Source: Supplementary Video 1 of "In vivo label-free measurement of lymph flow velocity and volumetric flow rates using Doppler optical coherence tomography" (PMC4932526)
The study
The authors develop Doppler optical coherence tomography (OCT) to measure lymph flow in living, anaesthetised mice without injecting a dye. OCT maps light scattering in tissue; lymph scatters very little, so a vessel lumen looks dark.

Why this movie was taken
It demonstrates the frame (B-mode) version of the method, in which the beam sweeps rapidly across one vessel in a plane roughly perpendicular to flow. The vessel is the afferent lymphatic of the popliteal lymph node in the hindlimb of a C3H male mouse, exposed by removing skin. Three panels show the same cross-section: left, OCT scattering image with time in seconds; middle, the segmented inner vessel boundary (yellow) with its area in µm²; right, calculated flow velocity inside the lumen in colour, with volumetric flow rate in µL/h. The colour bar is not in the frames. Analysis window 0.96 s; clock 0 to 298.6 s. Scale bar 20 µm.

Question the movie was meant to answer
How do lumen area, flow velocity across the lumen and volumetric flow rate behave over about five minutes, and are they related?

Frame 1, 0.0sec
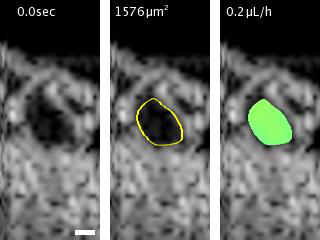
The dark oval in this tissue is the lumen of a collecting lymphatic, which carries fluid, proteins and immune cells drained from the lower hindlimb into the popliteal lymph node. Lymph is nearly free of scatterers, so the lumen stands out against the brighter vessel wall and surrounding connective tissue and fat. In collecting lymphatics generally, an endothelial lining is wrapped by contractile muscle cells. Pacemaker depolarisations open calcium channels, the muscle squeezes the segment, and one-way valves between segments turn that squeeze into forward flow. Pressure from upstream filling, limb movement and neighbouring segments also drives lymph. No valve or individual muscle cell can be resolved here.

By following area and velocity together, the experiment asks whether flow is set by this segment's own contraction or by pressures arising elsewhere.

At the start the vessel is open and lymph is barely moving. The lumen measures 1576 µm², equivalent to a circle about 45 µm across, and carries 0.2 µL/h, a mean speed of only about 35 µm/s. Velocity is almost uniform across the lumen, without a visible fast core, as expected if flow is near zero. This is probably a pause between flow pulses, but one frame cannot show whether the wall is relaxed or partly contracted.

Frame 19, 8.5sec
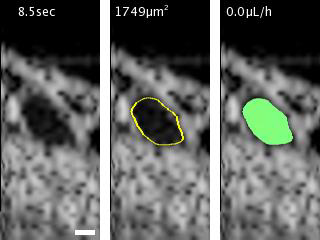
The vessel stays in its quiet phase: the lumen remains open while lymph comes to rest, with net flow reading 0.2 µL/h until 1.0 s and then 0.0 to 0.1, and no fast core in the velocity map. No contraction occurs in this segment, since the lumen never narrows below its starting size. Area rises to about 1760 µm² within two seconds, then wavers between roughly 1680 and 1900, ending at 1749.

The early gain could be slight filling: widening a millimetre of vessel this much over 8.5 s takes under 0.1 µL/h, too little to register. But the overlying tissue also shifts, so the beam may be cutting a slightly different section, and the later swings look like boundary-tracing scatter.

A brief, tiny velocity spot at the deep wall at 5.7 s is probably phase noise or a passing scatterer, not a stream. The stillness fits balanced pressures or closed valves, though neither is visible, and supports the earlier reading of a pause.

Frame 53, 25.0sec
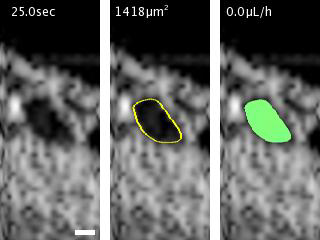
The lymphatic first keeps its width while lymph makes a weak movement, then narrows as that movement fades. Lumen area wavers between 1585 and 1780 µm² until 15.4 s, then falls to about 1420 by 23.0 s, some 19% below its value at 8.5 s, and the flank facing the skin surface flattens most.

Flow builds to 0.3 µL/h at 14.4 to 15.4 s (mean speed about 50 µm/s), with a faint faster centre like the profile of fluid moving through a tube, then declines through 0.1 to zero by 23.0 s, just as the lumen reaches its smaller size. About 0.5 nL passes in all. The narrowing releases about 0.15 µL/h per millimetre of vessel, so a millimetre or two emptying together could supply the falling part of this flow. It cannot explain the start, because flow rises before area falls, so pressure from elsewhere probably began it.

In other work a lymphangion's contraction cycle takes 1 to 3 s (PMC12148206), so narrowing over some 8 s without refilling looks more like slow emptying, wall recoil or a gradual rise in muscle tone than a beat. The surrounding tissue pattern also changes, so a drifting section may account for part of it.

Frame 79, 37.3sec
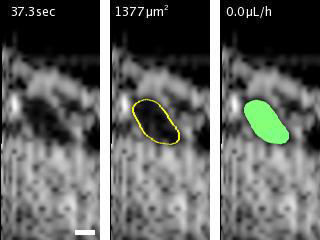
The lymphatic has stopped narrowing and now holds a smaller calibre, with lymph again essentially at rest. Lumen area stays between 1417 and 1531 µm² until 36.5 s, rising slightly near 30 to 32 s and then sliding back. The last reading, 1377, continues that gentle slide by about as much as successive readings scatter, so it is not yet evidence of a contraction.

A phasic beat would normally relax and refill within seconds, but this lumen stays about a sixth below its area at 8.5 s. That supports the earlier reading of a sustained change, probably higher muscle tone or lower filling pressure, although a drifted section remains possible.

Net flow reaches 0.1 µL/h only once, at 30.6 s (mean about 20 µm/s). It comes with a small velocity spot near the lumen's deep end, and another appears near the wall at 35.5 s. Both are too local and brief to be a stream, and are probably phase noise or passing scatterers such as cells. So calibre alone does not set flow here: lymph was just as still in the wider vessel.

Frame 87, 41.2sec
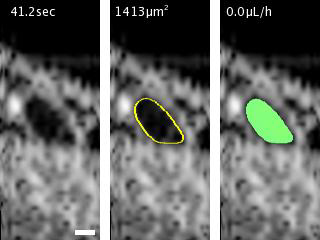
The lymphatic stays at its smaller calibre with lymph at rest, so the low reading at 37.3 s was not the start of a contraction. Lumen area recovers to about 1450 µm² by 39 to 40 s and ends at 1413, within the range held since 25 s. A real beat would have carried on narrowing and then refilled the vessel.

Flow reads 0.0 µL/h throughout, which at this calibre means a mean speed below about 10 µm/s. Any pressure difference along the segment must be very small, or a closed valve nearby is holding the lymph; neither can be seen.

The surrounding tissue changes no faster here than at other times, so a sudden jump of the imaged section is unlikely. Slow drift continues, however, and this quiet interval cannot separate it from a rise in tone or a drop in filling as the cause of the earlier 19% narrowing.

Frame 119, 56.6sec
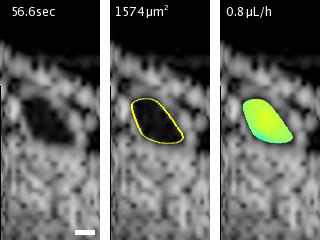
The lymphatic now carries its first strong pulse of lymph, and it widens as the pulse passes instead of squeezing. Lumen area first slips from 1413 to 1286 µm² at 47.0 s, when flow reads 0.3 µL/h. Flow then climbs through 0.8 at 48 to 49 s to a peak of 5.0 at 52.7 s (mean speed about 900 µm/s) and falls through 3.6 to 0.8 by 56.6 s, while area grows to 1621 at 53.7 s and is still 1574 at the end.

The slight narrowing before the pulse releases only about 0.13 nL per millimetre of vessel, whereas the pulse carries roughly 6 nL, the contents of about 4 mm of vessel this size. Pressure from elsewhere therefore probably pushed lymph through, perhaps a contracting neighbouring segment. Direction relative to the node cannot be read here.

The core runs faster than the margin, as in tube flow; the patchy values along the deep wall at the peak may be phase errors, not true backflow. Regaining calibre with inflow makes low filling a stronger explanation for the earlier narrowing, though tone may also have relaxed.

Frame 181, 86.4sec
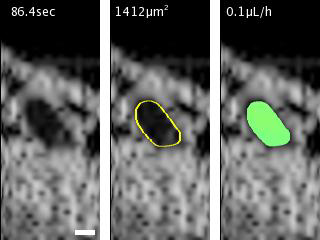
The lymphatic comes to rest after its first strong pulse, then carries a weaker one in the same direction, widening again as it passes. Flow decays from 0.8 to 0.0 µL/h by 66.2 s, rises to 0.9 at 72.0 s (mean speed about 170 µm/s) with a faster core, lingers near 0.6 to 0.7 until 75.7 s, then fades to 0.1. This pulse moves roughly 2 nL, a little under a third of the first.

Lumen area climbs with the flow, from 1421 µm² at 69.0 s to 1679 at 74.9 s. This fits lymph being pushed in from elsewhere and filling a compliant segment. Area then falls to about 1480 by 82 to 85 s as flow fades, probably through emptying, elastic recoil or modest tone. The last reading, 1412, is less certain because grey signal at the deep end blurs the boundary. A weak late contraction is possible, but it drives no measurable surge.

At 61.3 s a scattering body about 8 by 15 µm lies inside the lumen, probably one or more immune cells carried toward the node. It is absent a second before and a second after, as expected of something drifting through the imaged section.

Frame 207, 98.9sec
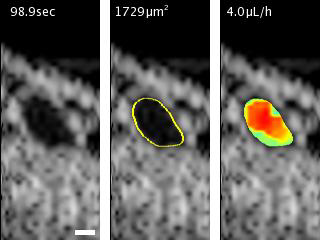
A second strong pulse of lymph is now running through the lymphatic in the same direction as before, and the vessel again widens as flow rises. Flow stays at 0.0 µL/h from 88.2 to 94.0 s, then climbs through 2.5 at 97.0 to a peak of 4.2 at 97.9 s (mean speed about 690 µm/s) and is still 4.0 at 98.9 s. Lumen area grows from 1583 to 1729 µm² meanwhile, so this segment is not squeezing the lymph along. A contracting neighbour or other outside pressure probably drives it. The surrounding tissue pattern also shifts, leaving tissue motion possible as a contributor.

Lymph moves fastest in the core and slowest along the deep wall, as wall drag predicts; the small slow notch at the opposite flank, present in one reading only, is probably a phase error.

During the preceding rest, area returned to 1521 µm² by 88.2 s, then rose slowly, consistent with slight filling. The peak comes about 45 s after that of the first strong pulse.

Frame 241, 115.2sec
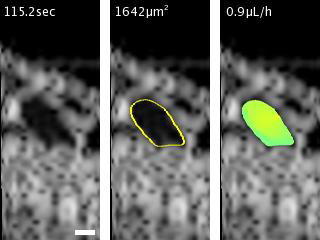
The second strong pulse ends with the lymphatic at its fullest, and the vessel then narrows as lymph begins moving again in the same direction. Flow drops from 4.0 to 0.0 µL/h by 102.7 s while lumen area climbs to 2110 µm² at 104.5 s. That peak is probably inflated by an irregular boundary, since the dark core of the lumen hardly grows after 102.7 s, but 1881 and 1915 at 107.5 and 108.5 s support real filling. The compliant wall probably stretched until pressures along the segment evened out, or a valve closed a short way off.

Area then declines to 1642 µm² by 115.2 s while flow holds at 0.4 µL/h from 109.4 to 112.2 s and peaks at 1.0 at 114.2 s (mean speed about 165 µm/s), with a faster core. Local emptying may contribute, through elastic recoil or a slow rise in muscle tone; in lymphatics generally, stretch can trigger contraction. This narrowing displaces about 0.15 µL/h per millimetre of vessel, so some 3 mm shrinking together could supply the plateau, but the later peak would need about 7 mm or a push from elsewhere. The surrounding tissue pattern also changes, so section drift may exaggerate the narrowing.

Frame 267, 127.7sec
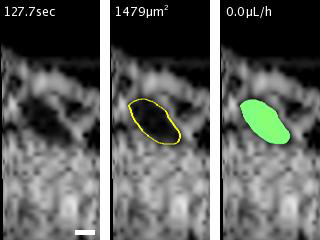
The lymphatic's weak pulse dies away and the vessel settles back to its resting calibre. Flow drops from 0.9 to 0.3 µL/h by 117.0 s, lingers near 0.1 from 118.0 to 124.7 s and then reads zero, the faster core fading with it. Lumen area falls to 1454 µm² by 118.0 s. The later rise to 1629 at 121.9 s comes as the outline's deep end stretches to a point while the dark core of the lumen does not grow, so it is probably tracing scatter rather than refilling.

Between 115.2 and 119.0 s roughly 0.4 nL passes, while the narrowing releases about 0.14 nL per millimetre of vessel. About 3 mm emptying together could supply this tail, so local emptying is plausible here.

The final 1479 µm² is near the calibre held from 25 to 41 s, without the prompt refilling expected after a beat. Elastic recoil as filling pressure falls is therefore probably the simpler explanation, though rising muscle tone, or the tissue drift continuing through this interval, could contribute.

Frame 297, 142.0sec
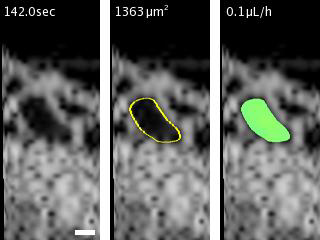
The lymphatic narrows a little further and then holds steady, with lymph almost still. Lumen area falls from about 1500 µm² at 130.5 s to 1375 by 134.4 s, then stays near 1360, close to the 1336 µm² reading just before the first strong pulse. Without refilling, this still does not look like a phasic beat.

The flank facing the skin flattens and becomes slightly concave near the deep end, rather than the lumen shrinking evenly. That suits an underfilled, compliant vessel pressed by surrounding tissue, so low filling pressure is probably a better explanation than muscle tone, though a drifting section could also reshape the outline.

Flow reads zero during the narrowing, which would displace about 0.12 µL/h per millimetre. Little net emptying therefore passed through this section; the narrowing may be local, drain both ways or be partly drift. The final 0.1 µL/h (mean about 20 µm/s), with a barely faster core, could begin another pulse, but one reading cannot establish that. Brief wall spots at 130.5 and 132.5 s are probably noise.

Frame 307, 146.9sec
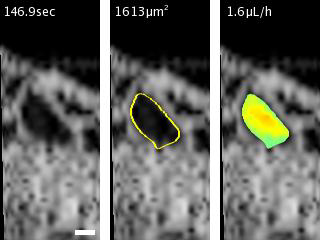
The lymphatic carries a third strong pulse, in the same direction as before; the tiny flow at 142.0 s was probably its start. Flow reaches 0.9 µL/h by 143.0 s while lumen area is almost unchanged at 1372 µm², then 3.1 at 144.0 and a peak of 3.7 at 145.0 s (mean speed about 650 µm/s), before falling to 1.6. Roughly 3 nL has passed.

The vessel widens only after flow begins, to 1585 µm² at the peak, so pressure from elsewhere probably drives lymph in and refills this segment. The flank that had caved in straightens and bulges, supporting the underfilled-vessel reading, although a pointed deep corner may inflate the final 1613 µm². The slow deep margin fits wall drag, but the sharp-edged fast plateau is probably partly phase error.

Strong pulses have peaked near 53, 98 and now 145 s, 45 and 47 s apart, with weaker ones following the first two by 16 to 19 s. Such regularity suggests a pacemaker-driven segment elsewhere, though three cycles cannot prove it.

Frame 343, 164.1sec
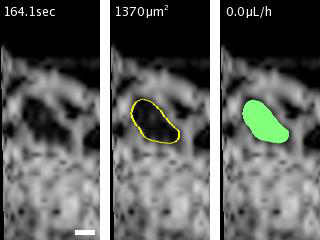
The lymphatic repeats the fill-then-drain sequence seen after the pulse near 98 s. As the strong pulse dies from 1.6 to 0.1 µL/h, the lumen stretches to 1902 µm² at 148.8 s, so inflow probably stops as pressures even out or a valve closes nearby. Lymph then moves weakly in the same direction, at 0.4 µL/h from 152.5 to 155.5 s (mean speed about 70 µm/s), while area falls to 1557 µm² and flow fades to zero by 162.1 s.

This weak flow carries roughly 0.8 nL, and narrowing to 1521 µm² releases about 0.3 to 0.4 nL per millimetre, so 2 to 3 mm emptying together could supply it. Passive recoil is probably enough, although stretch-induced contraction is possible.

The lumen ends at 1370 µm², its area before the pulse, with the skin-facing flank caved in again, which supports underfilling; slow section drift may contribute. The weak flow comes only 7 to 10 s after the strong peak, so the 16 to 19 s delay I noted earlier is not fixed.

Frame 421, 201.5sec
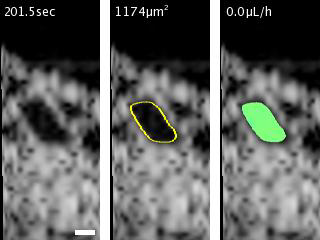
The lymphatic sinks to a small calibre, then takes a fourth strong pulse that refills it, in the same direction as before. Lumen area falls from 1370 to 1259 µm² by 176.5 s, when flow reads only 0.3 µL/h. A second later flow is 3.0, and it peaks at 3.1 at 178.5 s (mean speed about 535 µm/s) before fading to 0.0 by 183.4 s. Area jumps to 1613 µm² with the peak and holds near 1550 until 191 s. The core outruns the deep margin, as wall drag predicts. About 2.9 nL passes, against some 0.3 nL stored per millimetre of wall, so pressure from elsewhere probably drives lymph in.

This pulse comes 33 s after the last, against 45 to 47 s before, so the driver, if it is a pacemaker, has quickened.

A weak movement of 0.3 µL/h follows at 190 to 191 s. It starts before the lumen begins to narrow and without distension, so recoil did not start it. Area then drops to 1288 µm² by 194.9 s and 1174 by 201.5 s. That first step releases up to 0.25 µL/h per millimetre, more than the 0.1 measured, so drainage may be local or two-way. Slow underfilling or rising tone fits; section drift may exaggerate it.

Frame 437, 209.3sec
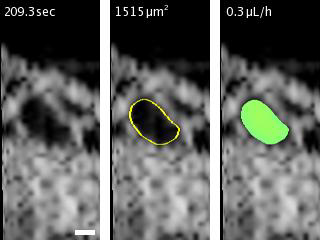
The lymphatic carries a fifth strong pulse, in the same direction as before, and refills from its narrowest calibre. Flow rises from rest to 0.9 µL/h at 203.5 s and a peak of 3.2 at 204.5 s (mean speed about 590 µm/s), then fades through 2.7 to 0.3. Lumen area grows from 1174 to 1556 µm² alongside the surge, so pressure from elsewhere probably still drives it. Roughly 2.8 nL passes, while widening stores about 0.4 nL per millimetre. Regaining calibre with inflow supports underfilling as the main cause of the preceding narrowing, though relaxing tone or section drift may contribute.

Lymph runs fastest toward the skin-facing side and slowest at the deep wall; the isolated fast spot at 203.5 s is probably phase noise or a scatterer.

As after the pulse near 178 s, and unlike those near 98 and 145 s, the vessel does not distend as flow dies: area plateaus, then ends at 1515 µm², perhaps because it began emptier.

Strong pulses now fall about 45, 47, 33 and 26 s apart, so the driver is speeding up.

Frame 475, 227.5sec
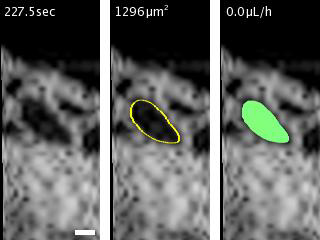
The lymphatic settles after its strong pulse and slowly narrows without pushing a measurable stream of lymph through this section. Flow fades from 0.3 to 0.1 µL/h by 212.1 s and from 215.0 s reads mostly zero, with isolated 0.1 readings, while the faint faster core disappears. Lumen area stays near 1560 to 1620 µm² until 214.0 s, then declines through 1409 at 224.5 s to 1296. From 212.1 s, the narrowing displaces only about 0.06 µL/h per millimetre, close to the smallest readable flow, so slow drainage could go undetected.

The deep end tapers and the lumen becomes slimmer, probably through underfilling, although rising tone or section drift could contribute, since the surrounding tissue also changes. The paired fast and slow spots at the deep wall at 218.9 s are probably phase noise or a passing scatterer.

No distinct weak after-pulse appears this time. Earlier ones followed marked distension near 98 and 145 s, but also followed the pulses near 53 and 178 s without it, so wall recoil alone does not explain when they occur.

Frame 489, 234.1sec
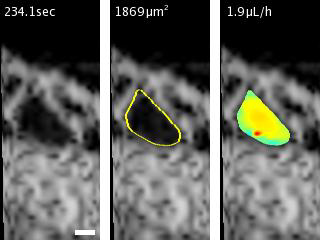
The lymphatic starts another pulse, in the same direction as before, and the segment again widens instead of squeezing. Flow stays at or below 0.1 µL/h until 231.4 s, reaches 0.5 at 232.3 s and then 1.9 at both 233.3 and 234.1 s (mean speed about 320, then 280 µm/s). Lumen area grows from about 1380 at 230.4 s to 1869 µm², so pressure from elsewhere probably drives lymph in.

Roughly 0.9 nL passes while widening stores about 0.5 nL per millimetre, so stretching a couple of millimetres of wall could absorb everything delivered so far. The pointed skin-facing corner may inflate the last area, and the surrounding tissue pattern changes sharply, leaving section drift or tissue motion as contributors.

The core outruns most of the margin, as wall drag predicts; the isolated fast spot beside slow values at the deep wall is probably phase error.

This pulse comes about 29 s after the last strong one. That is close to the preceding 26 s and well short of the 45 to 47 s between the first three, so the driver has probably settled to a faster rhythm, though each pulse now tends to be weaker.

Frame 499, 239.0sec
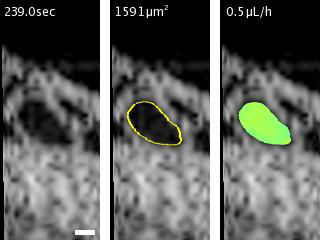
The driving pressure behind this pulse now fades, and lymph slows while the vessel settles near its usual resting calibre. Flow eases from 1.9 to 1.6 µL/h by 236.1 s, then falls to 0.5 (mean speed about 85 µm/s), and the fast core flattens with it. Including its rise, the pulse has carried roughly 2.7 nL, about as much as the one near 205 s despite a lower peak.

Lumen area drops from 1869 to 1711 µm² in one second as the pointed corner recedes and flow barely changes, so the 1869 reading was probably inflated. Genuine widening is nearer 0.2 to 0.3 nL per millimetre, so my suggestion that a couple of millimetres could absorb the pulse now looks weak; more lymph probably passed through.

From 236.1 s area falls only to 1591 µm² while flow drops by two thirds, so recoil here supplies little of the tail. The skin-facing flank dips slightly near the deep end, probably as filling pressure falls, though section drift remains possible.

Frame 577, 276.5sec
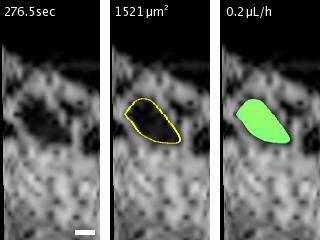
The lymphatic drains to rest, then a strong pulse surges through again in the same direction and refills it. After the previous pulse, flow fades to zero by 244.8 s and lumen area falls to about 1380 to 1480 µm², reaching 1294 at 257.3 s. Flow then rises from zero to 2.0 µL/h at 260.1 s and 2.6 at 261.1 to 262.1 s (mean speed about 475 µm/s), with a core clearly faster than the margins, before returning to 0.0 by 265.8 s. Area grows from 1299 to 1529 µm² with the surge.

Narrowing followed by prompt refilling resembles a beat more than some earlier episodes did, but lymph is still at the narrowest readings. Relaxing wall muscle could draw some lymph in, yet the widening takes up only about 0.28 µL/h per millimetre, and roughly 2.8 nL passes, so outside pressure probably dominates.

The lumen then stays near 1460 to 1570 µm² at rest, perhaps because pressures are balanced or a valve is closed, before a faint movement of 0.2 µL/h at 275.5 to 276.5 s. The peak comes about 28 s after the last, close to the preceding 26 and 29 s intervals.

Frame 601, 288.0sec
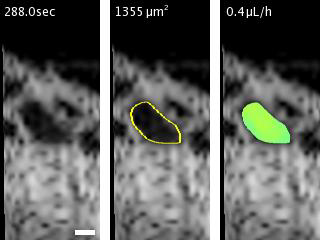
The lymphatic loses the calibre it had held, comes to rest, then carries another weak pulse in the same direction. Lumen area drops from 1521 to 1270 µm² between 276.5 and 283.1 s, so the calibre held after the last pulse was brief. That narrowing displaces about 0.14 µL/h per millimetre, while flow fades from 0.2 to 0.0, so slow drainage could account for it; section drift may exaggerate the change. The dented skin-facing flank again favours underfilling.

Flow then reaches 0.4 µL/h at 285.1 s, just as area reads its lowest, 1179, and 0.7 at 286.1 to 287.0 s (mean speed about 145 µm/s), before easing to 0.4. Here flow starts as the lumen narrows. That last step, if real, would release about 0.4 µL/h per millimetre, enough for the first flow, and the lumen regains 1329 µm² a second later, so a weak local contraction is possible. It rests on one reading, though, and flow is greatest once the lumen is widening again, so outside pressure probably supplied most of the roughly 0.5 nL.

Lymph runs faster toward the skin-facing side than along the deep wall. The wall spot at 284.1 s is probably noise. This pulse comes about 25 s after the last, so the quick rhythm persists although the pulse is far weaker.

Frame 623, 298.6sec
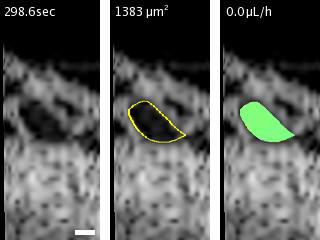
The lymphatic returns to rest as the last weak pulse dies away, and it ends the recording open and quiet, much as it began. Flow falls from 0.4 to 0.1 µL/h by 289.8 s and reads 0.0 to 0.1 from then on, staying at zero from 293.8 s, while the faster core flattens. This tail adds only about 0.1 to 0.2 nL.

Lumen area rises from 1344 to 1487 µm² by 291.8 s, then settles to 1383. Such widening would take up about 0.26 µL/h per millimetre, more than the measured flow, and it appears as the outline's deep end stretches to a point, so much of it is probably tracing scatter. Wall velocity spots at 291.8 and 295.6 s are probably noise.

Over five minutes, lymph moved in same-direction pulses that came faster and grew weaker: about 45 to 47 s apart at first, then 33 s, then 25 to 29 s. Strong pulses coincided with widening, whereas similar calibres also occurred at rest. Area and flow are therefore related during pulses, but calibre alone does not set flow. This favours pressure from elsewhere filling a compliant segment, although its source, any local contraction and valve action remain unresolved.

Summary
This collecting lymphatic carries lymph toward the popliteal node. In such vessels generally, wall muscle and one-way valves combine with outside pressures to move it. Here lymph mostly rested and moved in brief pulses, all in the same direction. Strong pulses peaked near 53, 98, 145, 178, 204, 233 and 262 s, at 5.0, 4.2, 3.7, 3.1, 3.2, 1.9 and 2.6 µL/h, followed by a last weak one of 0.7 near 286 s. The gaps shortened from about 46 s to 25 to 29 s. Weaker movements appeared near 15, 72, 114, 154, 190 and 276 s. The lumen ranged from 1174 µm² (201.5 s) to 2110 (104.5 s, probably inflated). It widened with strong pulses, stretched further as flow died near 104 and 149 s, then narrowed slowly. Its skin-facing flank flattened or dented when narrow, as at 142.0 s. The segment probably behaved as a compliant tube filled by pressure from elsewhere and emptied slowly, by recoil or rising tone. No clear phasic beat was seen, though a small one is possible at 285.1 s.

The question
Flow was intermittent, between 0.0 and 5.0 µL/h, with 0.1 or less in about 60% of readings and an average near 0.4. During stronger flow the core usually outran the margins (53 to 57 s); at rest velocity was nearly uniform (142.0, 227.5, 298.6 s). Area and flow are related in time: the lumen was usually narrow as a strong pulse began, widened as flow rose (47 to 54, 143 to 145, 176 to 178, 201 to 205, 230 to 233 and 258 to 261 s) and tended to be widest some 5 s after the flow peak. Calibre alone does not predict flow: 1549 µm² carried 5.0 µL/h at 52.7 s and none at 187.1 s. Tissue just beneath the vessel shifted with strong pulses while deeper tissue changed little, which suits local widening better than limb movement but does not exclude it. The cause remains unresolved: one cross-section with slow drift and boundary scatter cannot identify the driver, valve action or a local contraction.

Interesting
First, pulses came faster while they weakened. Volume per cycle fell from about 9 to 3 nL, yet average flow held near 0.4 to 0.5 µL/h from about 140 to 280 s. Each pulse may deliver less because it has less time to refill. Raised pressure also makes lymphatics beat faster and less strongly (PMC7600536), but this lumen became narrower between pulses, not fuller. Anaesthesia may contribute too. Confidence is moderate for the pattern and low for the cause. Recording diameter and pressure at several sites, with muscle calcium channels blocked, would test this.

Second, weak after-pulses faded as the rhythm quickened: 0.9 µL/h near 72 s, 1.0 near 114, 0.4 near 154, 0.3 near 190 and no more than 0.2 later. Recoil of a stretched wall fits those near 114 and 154 s, when the lumen narrowed as lymph flowed, but the vessel widened with the one at 72 s and was not distended before the one at 190 s. A second, weaker driver is possible. Confidence is low. Controlled pressure steps with and without a muscle blocker would separate these.

Third, a scattering body about 8 by 15 µm lay in the lumen at 61.3 s and was absent a second before and after. It may be an immune cell or cluster heading to the node. Confidence is low, from one sighting; combining OCT with fluorescently labelled leukocytes would test it.

